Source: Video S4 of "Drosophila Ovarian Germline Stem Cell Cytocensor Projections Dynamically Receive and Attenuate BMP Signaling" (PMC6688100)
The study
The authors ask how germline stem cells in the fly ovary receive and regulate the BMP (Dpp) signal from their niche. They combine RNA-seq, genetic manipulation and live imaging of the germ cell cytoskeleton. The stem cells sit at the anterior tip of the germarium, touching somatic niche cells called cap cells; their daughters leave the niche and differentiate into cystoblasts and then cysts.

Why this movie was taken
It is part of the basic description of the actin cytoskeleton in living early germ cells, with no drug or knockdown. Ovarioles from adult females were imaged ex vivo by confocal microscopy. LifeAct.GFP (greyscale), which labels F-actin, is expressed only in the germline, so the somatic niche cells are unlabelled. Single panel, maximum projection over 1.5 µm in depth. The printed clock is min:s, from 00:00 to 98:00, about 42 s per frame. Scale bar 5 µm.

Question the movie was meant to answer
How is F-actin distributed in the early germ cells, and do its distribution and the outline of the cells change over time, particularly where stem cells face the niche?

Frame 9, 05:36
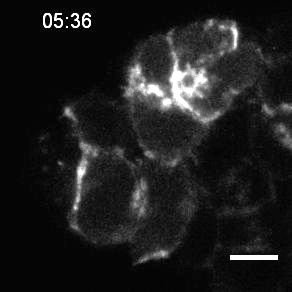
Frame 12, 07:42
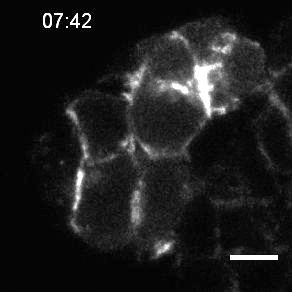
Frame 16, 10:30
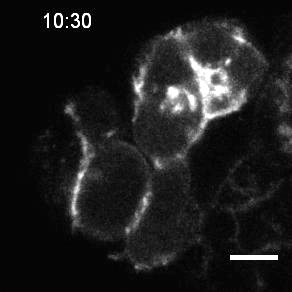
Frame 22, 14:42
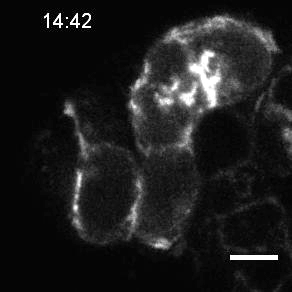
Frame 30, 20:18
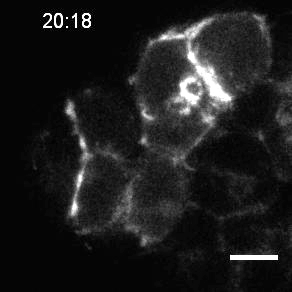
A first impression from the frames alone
An actin ring with a lumen of about 1 µm recurs on one contact for over 90 minutes, alternates with a short bar, and changes side of the wall. Seen: a thick ring lies on the upper-right cell's side of the wall at 02:48, 05:36, 08:24, 10:30 and 14:00. At 16:48-20:18 that side becomes a clean dense wall, and a ring about 2 µm wide sits on the middle cell's side. The ring then stays at the contact (28:00, 37:48, 44:48, 50:24, 58:48). It becomes a solid bar at 61:36-70:00 and is a ring again at 95:12-98:00. Known: sister germ cells in a cyst are joined by actin-rich ring canals. Inference: one ring canal tumbling between face-on and edge-on would explain the constant lumen and the bar, and would make these cells a cyst. The side change and the spikes around the ring fit less well. They suggest instead that the two cells push finger-like protrusions into each other in turn, each cut across as a ring. An interdigitating contact of this kind would be the more unusual result.

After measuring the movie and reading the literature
Actin rings joining sister cells in fly ovary
The bright actin rings in the upper cells are very probably the known cytoplasmic bridges (ring canals) between sister germ cells, and the apparent jump of one ring across the wall is better explained by two different rings, which are visible together in some frames.

Two limits first. Nothing here labels ring canals, fusome or membrane, and no full stack is available, so what the rings are is inference. The detector meant as a negative control failed in two other movies, so absence of rings in stem cells rests on the eye.

Sister cells of a fly germline cyst stay joined by ring canals. The first reader saw a recurrent actin ring, named this ordinary reading, and leaned towards interlocking fingers because the ring seemed to change side.

The rings are real. Profiles fitted 48 of 49 chosen views: lumen 0.97 ± 0.14 µm, rim 1.69 ± 0.17 µm, between frames 3 and 140. Choosing open views means constancy is not proved. Rings come in episodes, and frames 89-134 show a bar or irregular wall actin instead.

The side change is not supported as one ring's movement. Two rings are seen together by eye in 12 frames (3-7, 15-21), and both were fitted in the same frame twice (15 and 17). Which of them becomes the later contact ring is not traced. I expected walls to tilt between the main slab and Video S3; they are displaced in some frames but coincide in others, so the geometry is unsettled.

The rings recur in 4 of 4 cysts examined in 3 germaria, 2 of them measured. The paper colours these cells as one cyst but the searched text does not mention rings. Lifeact is known to mark ring canals and cortex, not the fusome. EM gives canals of 1.27 ± 0.28 µm in slightly older cysts, with membrane folds beside them, an ordinary source for the spikes. Our rim value is larger than that mean, and blur, saturation or first-division origin are possible but untested reasons. The paper's cyst projections mostly last a minute or two, which counts against stable fingers.

I put 88% on ring canals and 75% on two canals behind the side change. The reader's ordinary option, a cyst with ring canals, holds; one tumbling canal is incomplete; fingers lining the lumen are unlikely but not excluded. Swivelling of a canal within about 6 minutes (frames 64-75) is one episode in one cyst and cannot be told from partial sectioning. A canal and a membrane marker in fast thin stacks would decide. This is a good view of a known structure, hence the low score.

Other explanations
(a) Reciprocal finger-like protrusions cut across, as the first reader preferred: about 0.08. For: rings stand clear of the wall line in frames 5-7 and 9 and carry spikes; folds near canals are known from EM. Against: recurrence in 4 cysts at similar size; the paper's 2-cell-cyst projections have a median lifetime of roughly 1-2 min, up to about 6 (Fig. 2F read by eye); the alternation it explains is better given by two rings. A membrane label is missing, so it is not excluded. (b) Only one ring canal, tumbling and changing side: about 0.1 as the account of the side change; frames 15 and 17 hold two fitted rings, which one canal cannot give. One canal may still account for ring-bar changes within frames 52-102. (c) Fusome actin: about 0.01, since Lifeact does not label it. (d) Unrelated folds at different depths: about 0.03. The lumen-size test for it is weak because views were selected. Remaining side-change probability: identity simply undecidable, about 0.15.

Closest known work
Nearest, opened: PMC11058685: Lifeact and other actin probes in Drosophila germaria mark ring canals and cortex, not the fusome. Same: structure and probe class. Differs: no long tracking of a young cyst. PMC11870571, opened (journal version PMC13286353 seen in searches only): volume EM, canals 1.27 ± 0.28 µm in region 2a, first-division canals largest, nearby membrane invaginations. Same: size range and folds. Differs: fixed, later cysts. Also opened: PMC3723691, canals from arrested contractile rings, apparent size depends on focal plane; PMC11385318, lineage and size in later stages; PMC9454453, folded membranes and junctions beside canals in region 2b; PMC4312039, midbody rings and ring canals; PMC8391878, cyst background. Price 2023 and Loyer 2015 met only as citations. Left as new: at most the live view of rings coming and going in a young cyst, with no mechanism shown.

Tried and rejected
Single tracked ring: rejected, two coexist. Ring detector as specificity test: FAILED outside the main movie. At >45 it fires in mmc6 stem cell/cystoblast area 13/141 against cyst 16/141, and in S2 stem cells 7/60 against 19/60 in each cyst; at >30, 61/141 and 38/60. It therefore cannot show that rings are absent from stem cells; that rests on eye inspection of 16 sampled frames each of Videos S2 and S5 and of the main movie. It also hits its upper radius limit (1.6 µm diameter), so it gives no sizes. Bar length as proof: rejected. Wall tilt from overlay: mixed. Lag test that mmc6 is the same recording: best at lag 0 but weak (0.487 against 0.435-0.474); same-recording status rests mainly on matching clock and layout. Some S2 fits are poor (frames 36, 41). Checks failed and were rerun.

